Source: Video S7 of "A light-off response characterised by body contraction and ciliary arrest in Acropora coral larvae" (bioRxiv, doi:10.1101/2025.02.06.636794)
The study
The authors switch white light on and off and record the behaviour of planula larvae of the reef-building coral Acropora millepora, both free-swimming and tethered.

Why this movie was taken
It is part of the vertical positioning tests. Larvae 5 days after fertilisation are in a glass cuvette of seawater (44 mm high, 10 x 10 mm wide), filmed from the front at 20 fps under near-infrared light; larvae appear white on black. Three panels: A, larvae whose cilia were removed with hyperosmotic seawater, recorded for 50 s after mixing, stimulus light on; B, untreated larvae, white light on; C, the same batch as B, in darkness after the light was suddenly switched off (light and dark periods last 90 s). Fading tails span 30 frames and are coloured by mean track speed (blue slow, red fast). Playback is 10x. The footage is shown twice; in the repeat, magenta (B) and yellow (C) boxes mark the lower cuvette. No clock is printed. Scale bar 5 mm.

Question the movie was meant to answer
How do larvae move and distribute in the water column without cilia, in light and in darkness, and does this differ with height?

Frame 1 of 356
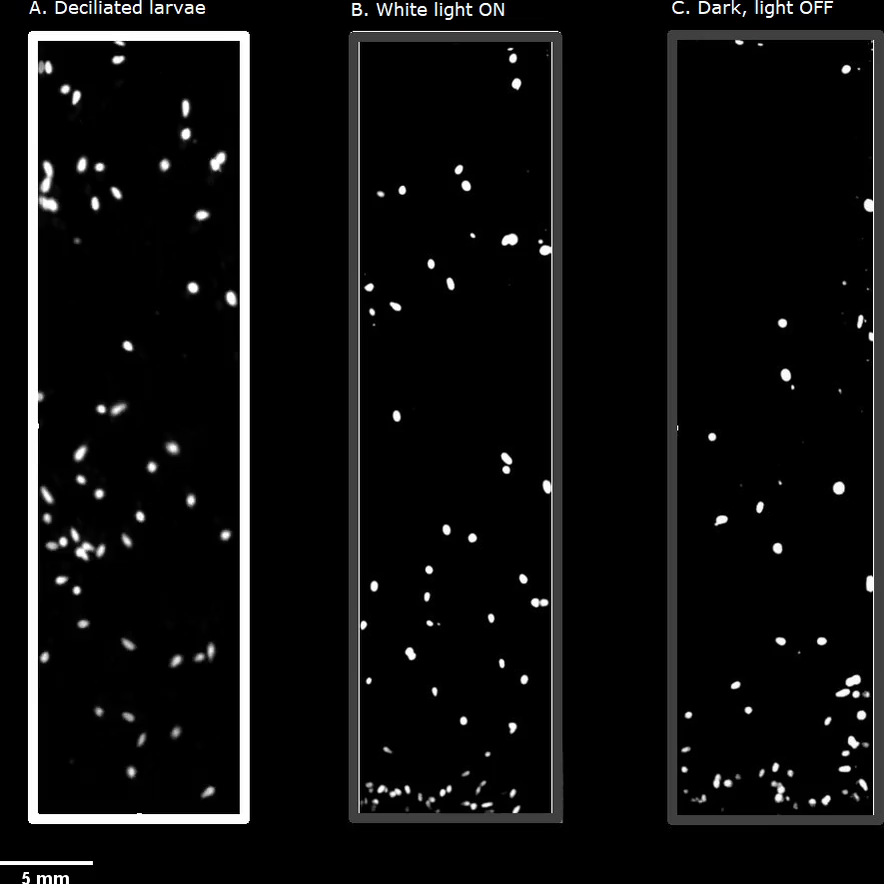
Each coral planula is a small, eyeless larva covered by ciliated ectodermal cells around an inner endoderm. The beating cilia drive it through the water, usually with the aboral end leading and the body turning about its long axis. Its depth depends on this thrust, on the direction the body points, and on its weight relative to seawater, which shifts as maternal lipid is used up. Light detection in such larvae is generally attributed to photoreceptive cells in the ectoderm, which could adjust ciliary beating or body orientation. Removing the cilia isolates passive buoyancy and drift, while the light-on and light-off panels test whether sudden darkness changes swimming and depth.

The deciliated larvae are dispersed through the whole column, as expected soon after mixing, with no layer on the floor. In the light, intact larvae occupy all depths, but many crowd within about 2 mm of the bottom. In the dark panel, larvae are also concentrated low, though more loosely, over roughly the bottom 7 mm and partly along one wall. This starting difference cannot yet be credited to darkness. No tracks have formed, so one frame cannot separate swimming from sinking, and a low position may reflect weight, downward swimming or earlier settling.

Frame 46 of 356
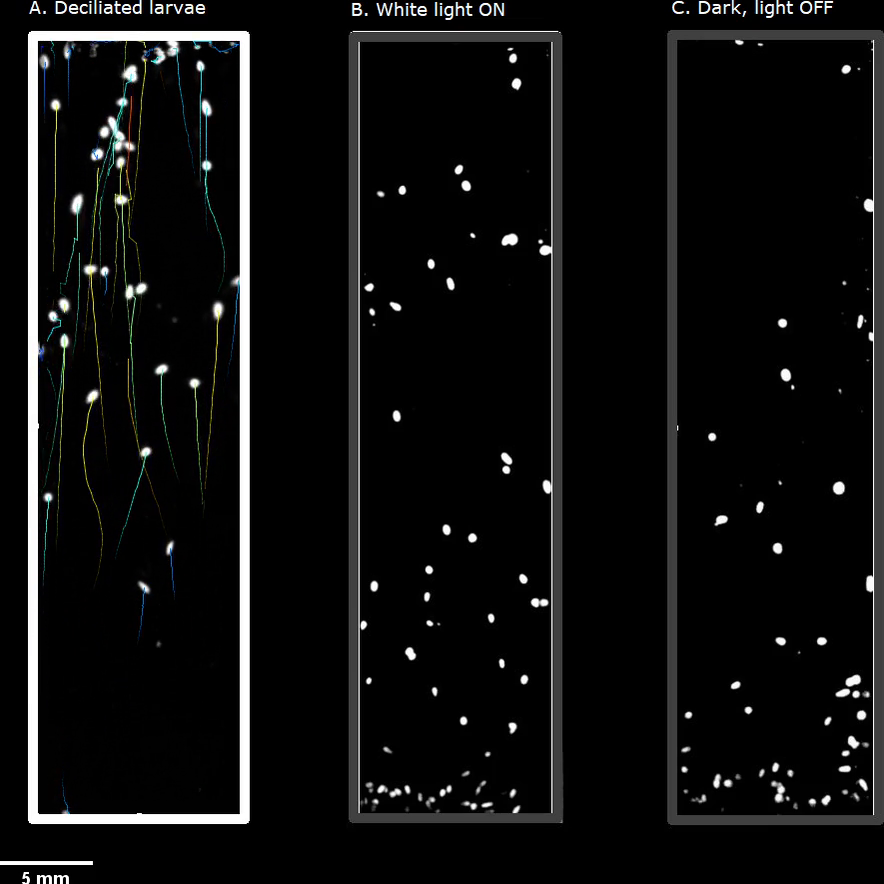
Without beating cilia, most larvae float upward, so at 5 days their bodies are lighter than the surrounding water. They first follow curved paths, probably in flow left over from mixing. They then rise along nearly straight, vertical tracks, empty most of the lower column, and begin collecting beneath the surface, where they slow and drift sideways. Maternal wax esters and other lipids, known to make *Acropora* eggs and larvae buoyant, probably provide this lift. Rise speeds differ, which could reflect lipid content, size or water flow. One larva instead sinks to the floor, so buoyancy is not uniform. Residual convection or hyperosmotic seawater, which is denser, could add to the rise.

This weakens weight as the main explanation for the intact larvae crowded low: if they are similarly buoyant, cilia-driven downward swimming probably keeps them there. The intact larvae in light and dark are held as still images here, so they say nothing yet about swimming.

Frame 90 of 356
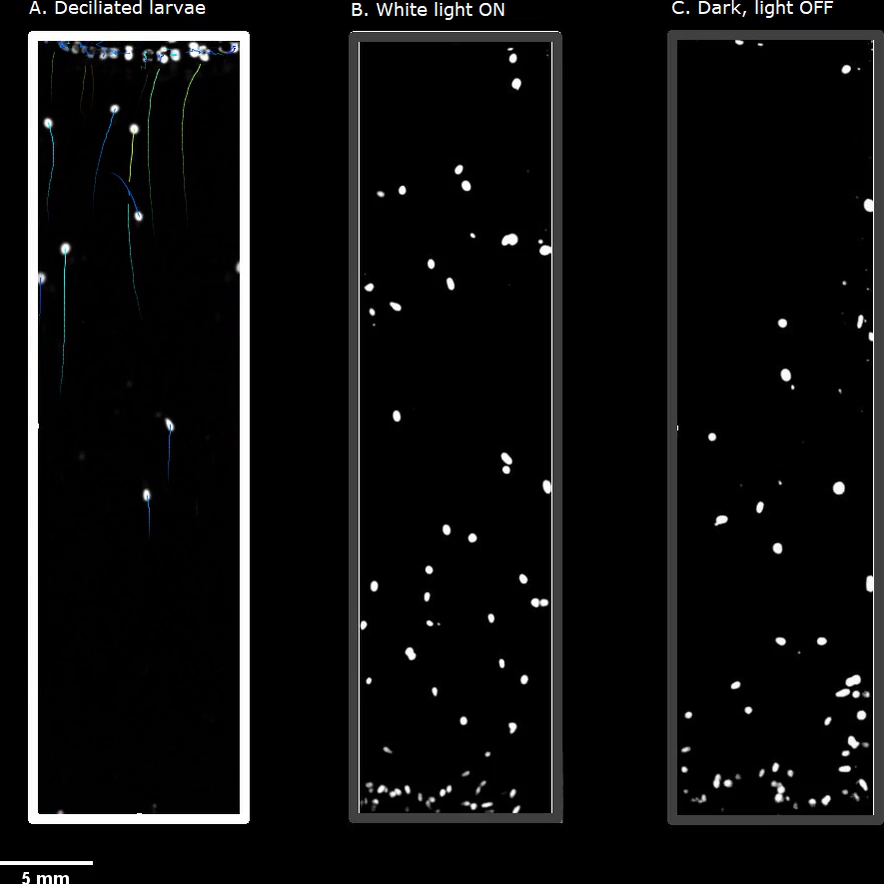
Most deciliated larvae complete their passive ascent and pack into a layer about 1 mm deep under the surface, where the slow, sideways tracks show that lift has carried them as far as it can. The lower half of the cuvette is now almost empty.

Buoyancy probably varies between individuals. The fast risers arrive first. Stragglers follow, including two mid-column larvae that gain only about 5-7 mm while another climbs about 13 mm. One larva drifts sideways, then sinks just over 2 mm as neighbours rise past it. Faint specks in the same upper and middle water also sink slowly, so the larvae are not riding a general upward current. The specks sink about as fast as that larva, however, so a local downward flow may be carrying it. Differences in lipid reserve, body size or tissue damage from deciliation probably add to the spread of speeds. The larva that sank earlier remains on the floor.

Upward flotation is thus the passive default here, one that intact larvae would have to oppose by swimming to stay deep. The light and dark panels are still frozen, leaving that untested.

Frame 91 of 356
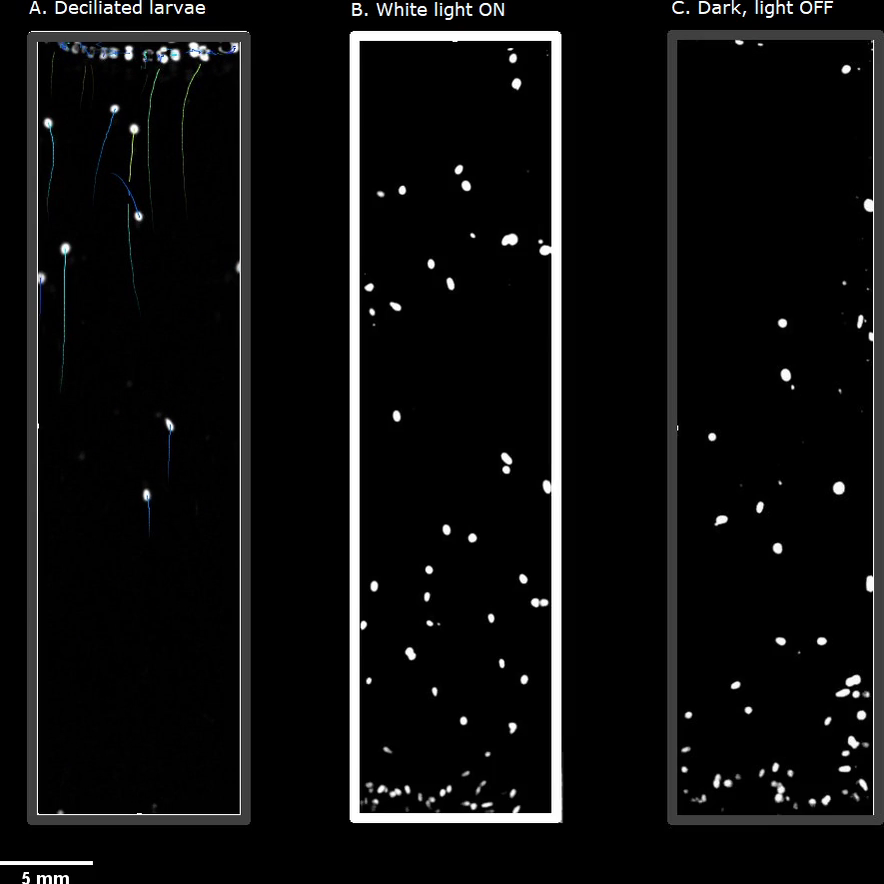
No larva has moved over this interval: the deciliated recording has ended and the intact larvae in light are about to play, so this is their starting state.

Set against the passive result, that state is informative. Without cilia, most larvae cleared the lower half of the column within the 50 s recording. The intact larvae instead occupy nearly all depths, with dozens close to the floor and no comparable layer under the surface. If their buoyancy is similar, ciliary thrust is probably offsetting their lift, at least in the deep larvae. The hyperosmotic seawater used for deciliation could exaggerate the difference by making treated larvae float more strongly.

Many larvae above the floor have their long axes near vertical, while those close to it point in more varied directions, some nearly horizontal. This might mean vertical swimming above and exploration of the bottom below, but a still image shows neither heading nor speed. The coming tracks should test this.

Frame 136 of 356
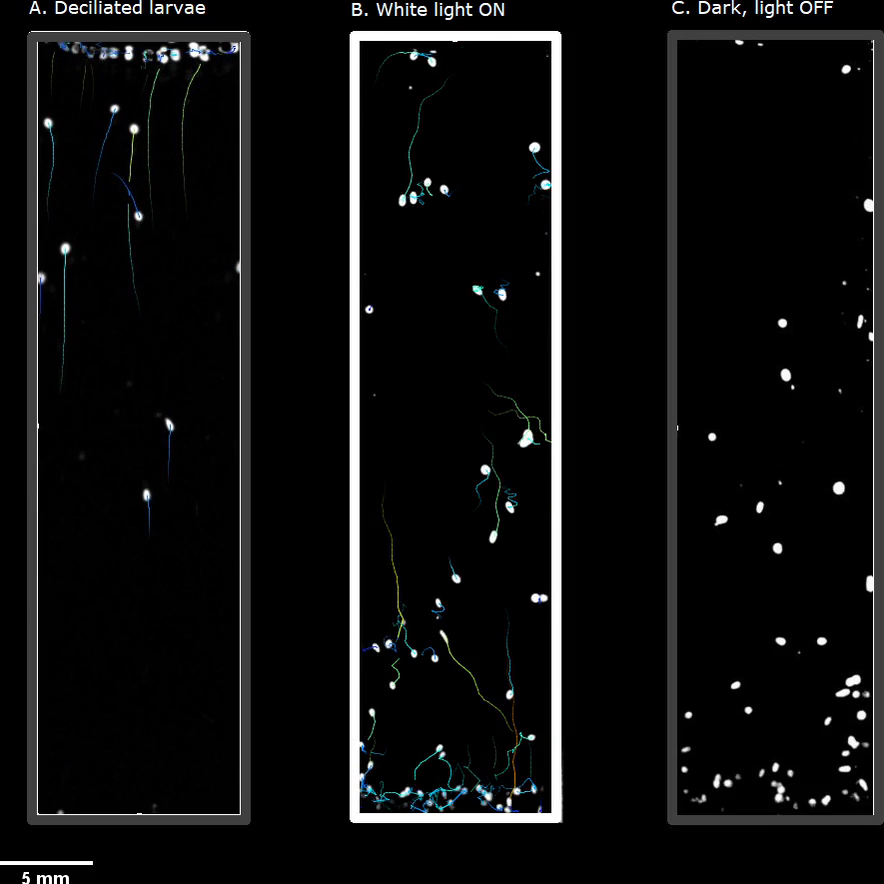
Intact larvae in light actively drive themselves downward, against the lift that floated most deciliated siblings. Several dive several millimetres along wavy, nearly vertical tracks, and the fastest few reach the floor. The waviness fits ciliary thrust with rotation about the long axis. Because passive drift was mostly upward, these dives probably need cilia beating with the body pointed down, perhaps guided by gravity.

Diving is not universal. One larva reaches the surface, and another, leaving the bottom zone, climbs about 5 mm obliquely. Others stay at mid-depth on slow, tight loops, as if thrust and lift nearly balance. One touching pair beside the wall barely moves and may be attached.

Near the floor, larvae slow and follow crooked, often sideways paths, so this layer consists largely of active larvae rather than settled ones. That supports the suspected switch from vertical travel to bottom exploration, although collisions with the floor and neighbours could also bend their paths. Whether light maintains this pattern awaits the dark recording, still frozen.

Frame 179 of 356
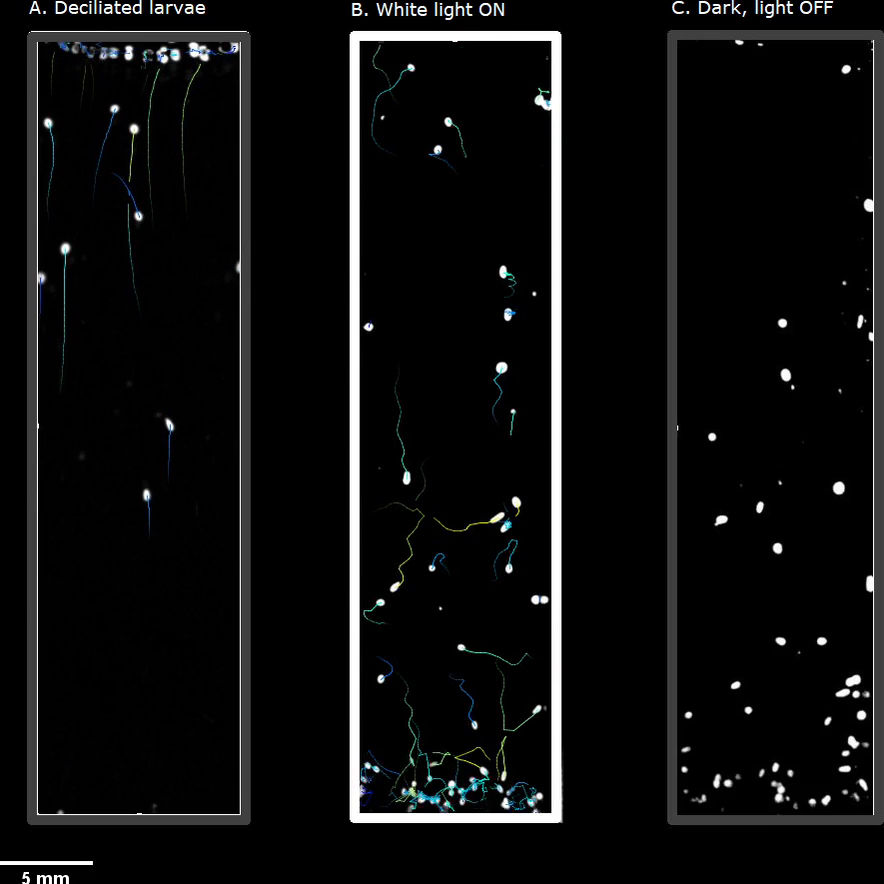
In steady light, the intact larvae keep exchanging between the water column and the bottom layer, so depth reflects continuous swimming rather than a fixed position. One larva dives about 16 mm from the upper quarter to mid-depth on a gently wavy path, sustained downward work against the lift shown by its deciliated siblings. Others reach the bottom layer, which stays crowded and active.

Some larvae also leave it. The oblique climber reaches the side wall, turns and crosses almost the whole cuvette horizontally; a second climber also turns back near the opposite wall. Contact may redirect them, and the confined width probably adds turns that open water would not. These fast crossings look propelled, whereas two larvae slowly rising beside a wall could be partly floating.

Tight loopers barely change depth, and the touching pair still hardly moves. Some tracks near the floor are now fast, so slowing there is not universal. The dark recording remains frozen.

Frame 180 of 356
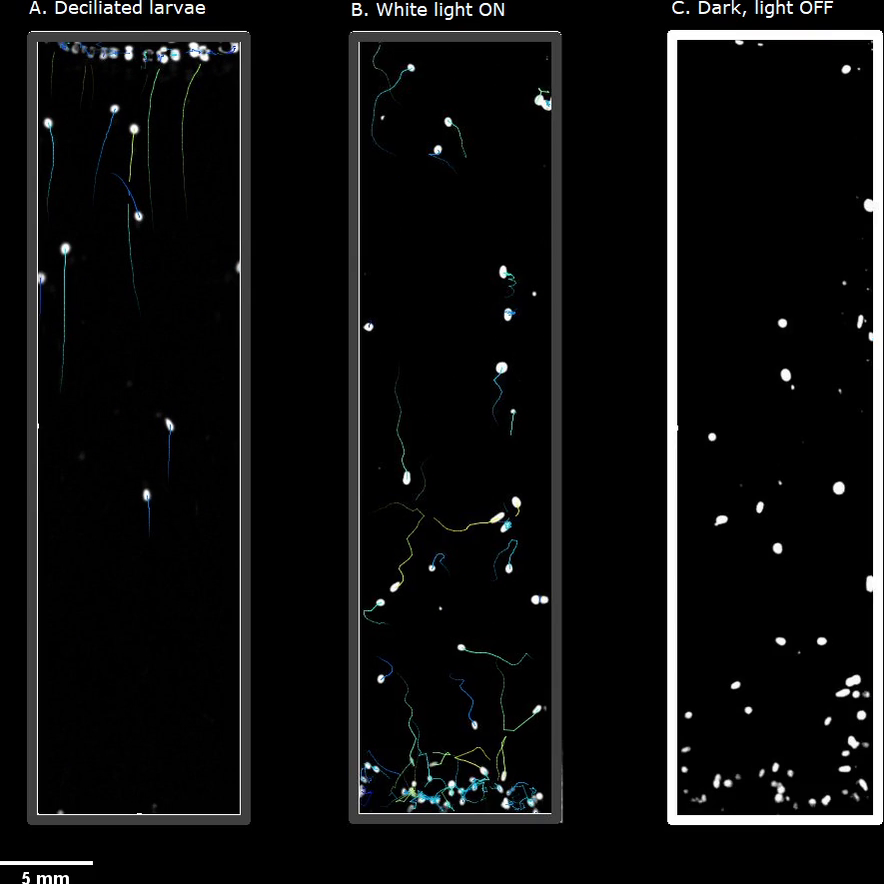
No larva moves in this interval: the light recording has ended and the dark one is about to play, so this is the dark group's starting state. If it begins just after the light goes off, these depths were mostly set by swimming in the preceding light, and darkness has had little time to act. That would explain why the larvae are still mostly low, with only a handful in the upper half.

Their looser bottom crowd, reaching several millimetres up beside one wall, could mean that some have already left the floor, but uneven gathering before the switch is just as possible.

The deciliated larvae now offer a test. If darkness stops or weakens ciliary beating, larvae should drift slowly upward on smooth, nearly straight paths. If it instead redirects swimming upward, they should climb faster on wavy, propelled tracks. Continued diving and crawling-like bottom paths would argue against a strong dark response.

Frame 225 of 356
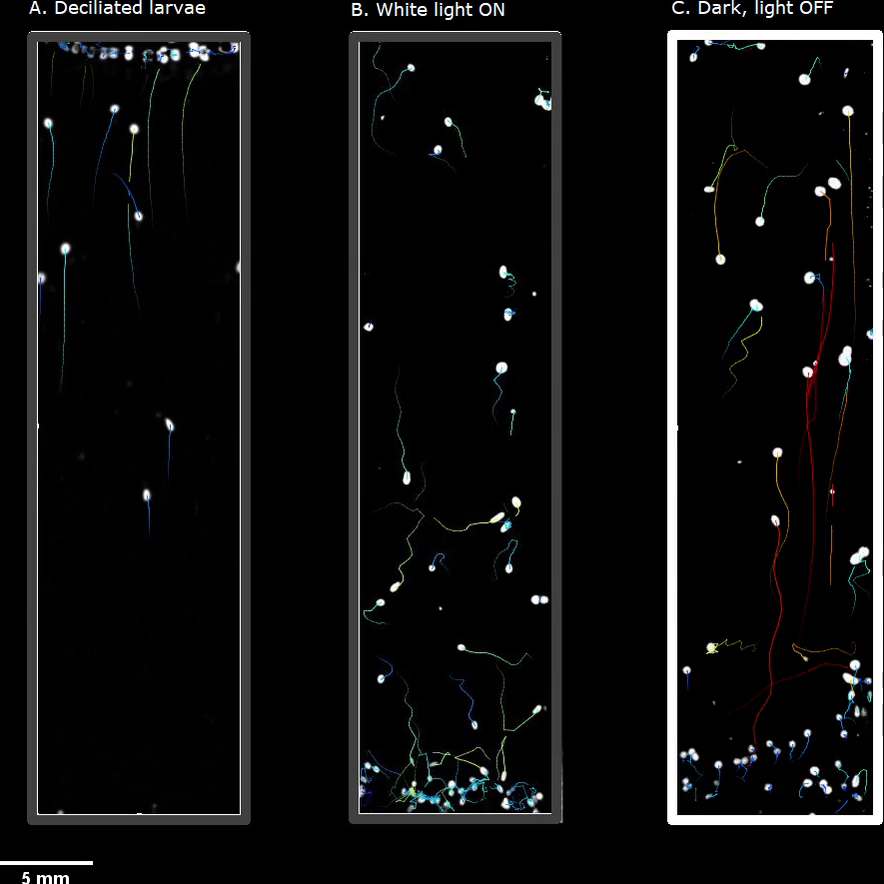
In darkness the intact larvae round up, and near the floor they stop travelling. Most bodies were elongated at the start; within roughly 10-20 frames most are nearly circular in outline, higher larvae first. Because this happens at all heights, it is more likely contraction than a shared turn toward the camera. Tethered larvae of the same study also shorten into a ball after dimming.

Near the floor, early crooked runs give way to slow, nearly vertical tracks, and many larvae lift about 2 mm. That matches the passive prediction: ciliary thrust has probably weakened, letting buoyancy take over. They rise at only about an eighth of the typical deciliated speed per frame, so some beating or lower buoyancy may hold them back. One or two still dash off fast with slender bodies.

Higher up, several larvae climb many millimetres, the fastest at about twice the typical deciliated speed per frame but no faster than the quickest deciliated risers. In light the fast swimmers were elongated, yet most of these climbers are round, and small specks in the same corridor rise almost as fast. Moving water therefore probably carries them in part. Cilia are not all stopped: one larva zigzags sideways low in the column. More larvae now occupy the upper half.

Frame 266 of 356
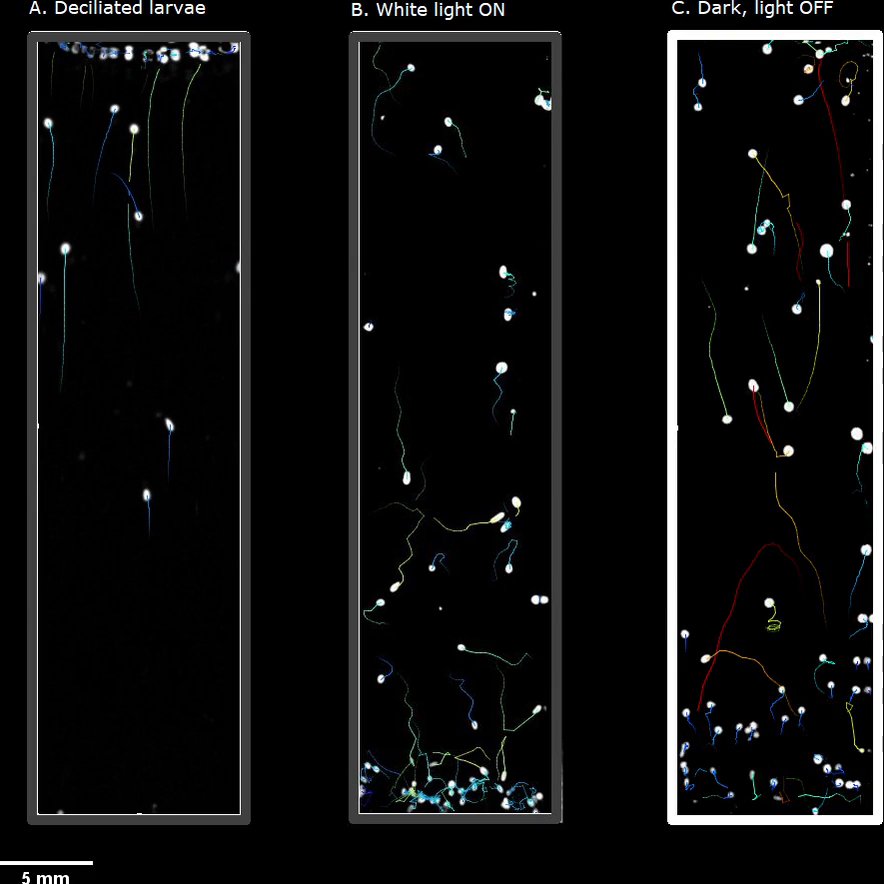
Darkness keeps separating the larvae by height, while most bodies stay round throughout the column. Near the floor most continue a slow, nearly vertical lift at about the same rate as before, gaining roughly 2 mm while a sparser bottom layer spreads upward. This still fits weakened or balanced ciliary thrust and mild buoyancy; it is slower than even the straggling deciliated larvae, so some opposing beat may remain. A few still travel sideways along the floor.

Higher up, larvae go both ways: about three descend roughly 10 mm through mid-column as others climb, one by about 16 mm, and no dense surface layer forms. Specks rise along the climbers' corridor and sink on the descending side, some nearly as fast as the larvae. Water circulating in the cuvette therefore probably carries much of this two-way traffic, and the round bodies suit passive carriage.

Flow cannot easily explain individual tight turns. One climber loops mid-ascent, the low zigzagger now rises in coils, and an elongated larva rises from the lower column, arcs over and dives back quickly. These probably still beat their cilia, so rounding up and loss of propulsion do not always go together; the clearest slowing is in the bottom group.

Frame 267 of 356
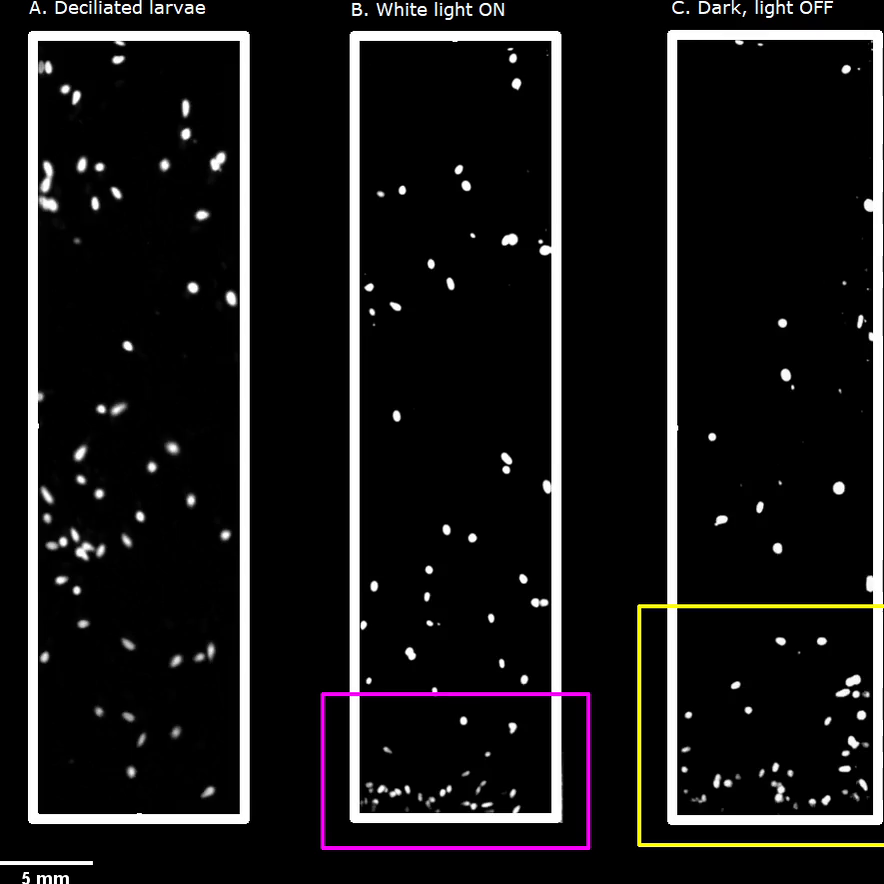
No larva made this jump: the footage has restarted, returning all three groups to their starting positions, so the same animals are about to be seen again rather than an independent repeat.

The reset does allow a before-and-after comparison. In light, the upper half held about 15 intact larvae at the start but only about 10 at the end; in darkness it rose from about 7 to nearly 20. These rough counts support net downward swimming in light and net ascent after light-off, despite individual exceptions. The low starting position of the dark group also fits descent during the preceding light.

The boxes pick out the bottom groups: roughly the lowest 6 mm in light, against 10 mm in darkness. The taller dark zone takes in loosely spread larvae that later lifted slowly, the strongest candidates for weakened ciliary thrust. Because the zones differ in height, their larval numbers are not directly comparable.

